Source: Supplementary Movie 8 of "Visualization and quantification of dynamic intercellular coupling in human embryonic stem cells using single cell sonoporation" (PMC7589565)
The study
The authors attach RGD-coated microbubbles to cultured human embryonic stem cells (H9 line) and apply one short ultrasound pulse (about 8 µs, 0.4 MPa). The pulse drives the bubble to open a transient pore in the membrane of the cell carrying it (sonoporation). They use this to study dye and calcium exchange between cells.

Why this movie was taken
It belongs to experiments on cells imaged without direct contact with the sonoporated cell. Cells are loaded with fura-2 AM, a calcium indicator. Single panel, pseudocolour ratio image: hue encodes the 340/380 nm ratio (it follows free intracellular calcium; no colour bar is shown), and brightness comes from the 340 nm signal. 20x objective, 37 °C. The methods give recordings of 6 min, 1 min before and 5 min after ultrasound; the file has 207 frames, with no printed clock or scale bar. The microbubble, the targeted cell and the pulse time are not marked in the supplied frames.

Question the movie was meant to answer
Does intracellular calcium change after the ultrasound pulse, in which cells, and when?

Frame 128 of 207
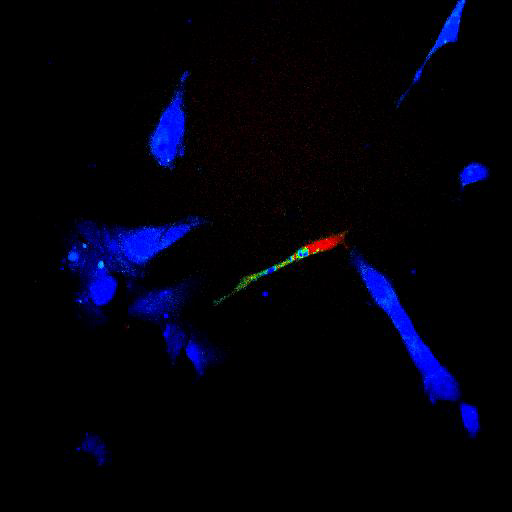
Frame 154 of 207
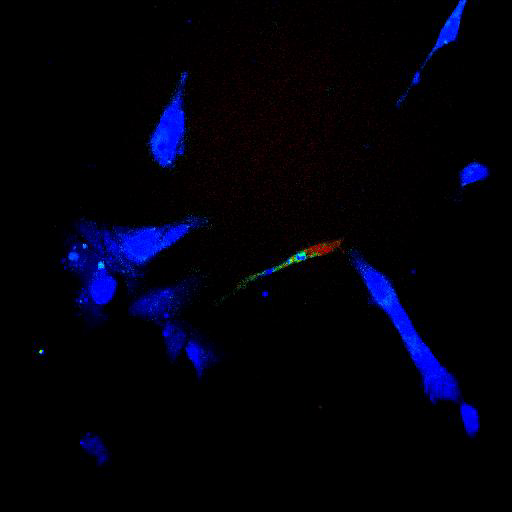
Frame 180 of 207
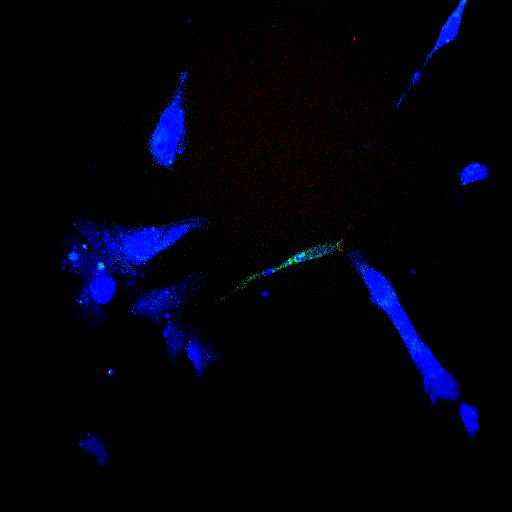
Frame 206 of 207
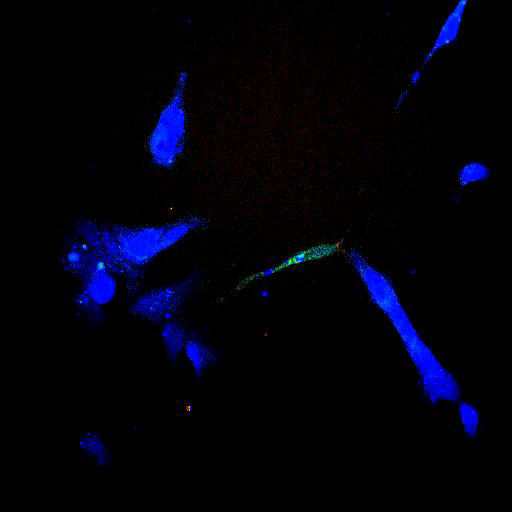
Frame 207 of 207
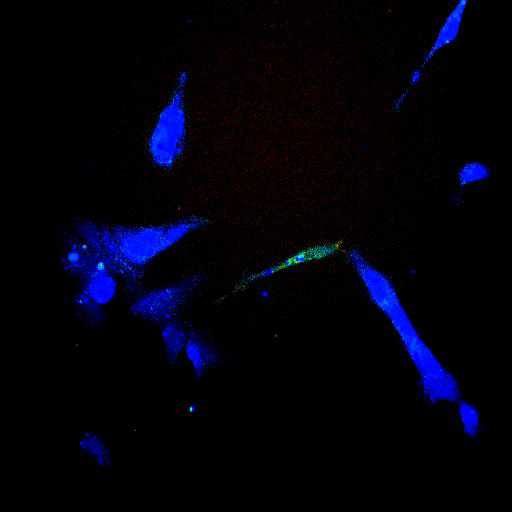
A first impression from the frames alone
After a long plateau, the body's ratio falls late, steeply and almost everywhere at once. Seen: the body stays at the top of the scale for over 50 frames, is a mixture of high and intermediate pixels at 165, intermediate at 171 and lower by 177. The rise began at the tip and crossed the cell as a front, but the fall shows no clear returning front. Known: membrane resealing lets pumps lower calcium, and ratio saturation can hide an earlier decline. Inference: a late reseal or a pump overtaking the leak could give this delayed collapse. So could cytosolic dye falling below a residual pool of trapped low-ratio dye, which would mimic recovery. The two readings have opposite meanings for survival.

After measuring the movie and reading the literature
Punctured cell's calcium drops abruptly after minutes high
In one recording, a stem cell punctured by a microbubble kept very high calcium and lost most of its dye signal for about three and a half minutes, then its calcium fell partway back within about half a minute across most of the cell body; a late-sealing hole could explain this but was not tested.

Two things were not tested, so they come first: whether the membrane sealed, and whether the cell lived. The figure for this movie, S4, could not be opened either; its caption says the cell's calcium is plotted.

What is seen, in one cell: calcium enters at the tip in frame 107 and fills the body by 108. The body stays near the top of the colour scale, with a slight decline once it comes off the ceiling, and then drops. In the core the hue-coded ratio goes from 0.91 (frames 161-164) to 0.18-0.20 (175-180), midpoint about 168. At the 3.45 s interval printed in sister movies that is about 210 s after entry, over about 30 s. Most of the body falls within 1.5 frames, with no returning front; the tip stays reddish, and the far process falls less and earlier.

Is calcium really falling, or is dye draining off a low-ratio residue? Draining can only lower the 380 nm signal. It rises instead, 136 to 525 in the larger core region, while 340 nm drops a quarter. A fixed-pool model misses the body step; in the far process it does nearly as well as a step. Background is steady. So in the body the fall is real but partial, and the ratio creeps up afterwards.

Does it repeat? In 2 of 3 other recordings traced, Movie 7's cell and a patch in Movie 6, a plateau ends in a partial fall with 380 nm rising; Movie 9's region does not fall by the end. The paper plots the Movie 7 case in Figure 7B.

Why so late here? This cell's 340 nm signal falls about 3% per frame before the drop and 0.2-0.4% after; none of 7 other cells or clusters does this. The simple inference is fura-2 leaking through a wound that then seals. Three results weaken it. On whole-body masks a decay to a residue fits as well as a sudden stop, and where a stop is preferred it comes at 173-175, after the ratio's midpoint. Movies 6 and 7 show the same step with no comparable dye loss. And the tip remains red. Pumps overtaking a shrinking leak is a live alternative.

The paper gives a pore life of 2-5 s; a review gives resealing over 1-10 min. This is thus an unusually slow single example of a known event, and a caution that one 'transiently' porated cell seems to have lost dye for minutes.

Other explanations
1. Trapped low-ratio dye unmasked as cytosolic dye drains. A constant pool cannot raise 380 nm; best fits miss the body step (rmse 0.16 and 0.22, against 0.037 and 0.020 for a sigmoid). About 4% for the body. It is NOT rejected for the far process (0.048 vs 0.040, 380 nearly flat) and fits the blue beads at the process base.
2. Pumps or mitochondria overtaking a shrinking leak, or lower dye load and buffering, without a discrete seal: about 33%. Favoured by points (b) and (c) above and by the slow decline before the drop; not tested.
3. Clipping hides a smooth earlier decline. Partly true before about 140; from 150 the core is coming below the ceiling and a break near 166 remains. About 5% as full explanation.
4. 380 nm background or illumination step. Background 380-equivalent 10.6 before and after, background colour unchanged, 7 other cells steady at 340 nm. About 2%. The control is mostly background pixels, not cells of matched ratio.
5. Movement or focus: centroid moves under 1 px between frames 164 and 201. About 2%.
6. Dying, emptied cell: dye retention after the fall argues against complete lysis, but survival is untested; about 8%.
(Rivals 1 and 3-5 concern whether the fall is real; 2 and 6 its cause.)

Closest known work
Nearest opened: PMC9031838 (review, passages): sonoporation pores open in <1 min and reseal over >1-10 min, resealing timed by cessation of influx. A seal at ~3.5 min falls inside that range.
PMC7589565 (source, passages): Fig 7B, same plateau-then-partial fall at about 35 s; differs in timing and lacks dye loss.
PMC12111609 (passages): resealing starts within seconds, most ATP released in 10-50 s. PMC7933147 (passages) and PMC5832802 (passages): post-resealing effects and PI kinetics; no matching calcium step seen.
Abstract only, not opened: PMC4197445 (dye leaks 2-3 s after wounding with a calcium transient, Dictyostelium), PMC6802926 (10-45 s).
Left as new: one hESC recording in which dye loss and a late calcium fall can be read together from the displayed ratio and 340 nm brightness. The kind of event is known.

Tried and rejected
Full-mask per-pixel 380 estimates: means rose but medians did not, because of dim edge pixels. On a core mask both agree; the core was chosen by brightness over frames 146-200, a selection that could favour dye-retaining pixels. First control sets were noise-selected and their 380 means rose, replaced by one selected on earlier frames, mostly background. 380 controls in other cells are insensitive because their hue is at the scale floor. A sharp stop of dye loss: undecided on unselected masks. Tip 380 estimates too noisy to read. Movies 6 and 7 tested for the same dye loss: absent. Early 340 nm is clipped at 255 in up to 39% of body pixels, so total dye loss is only a lower bound and its start is uncertain.

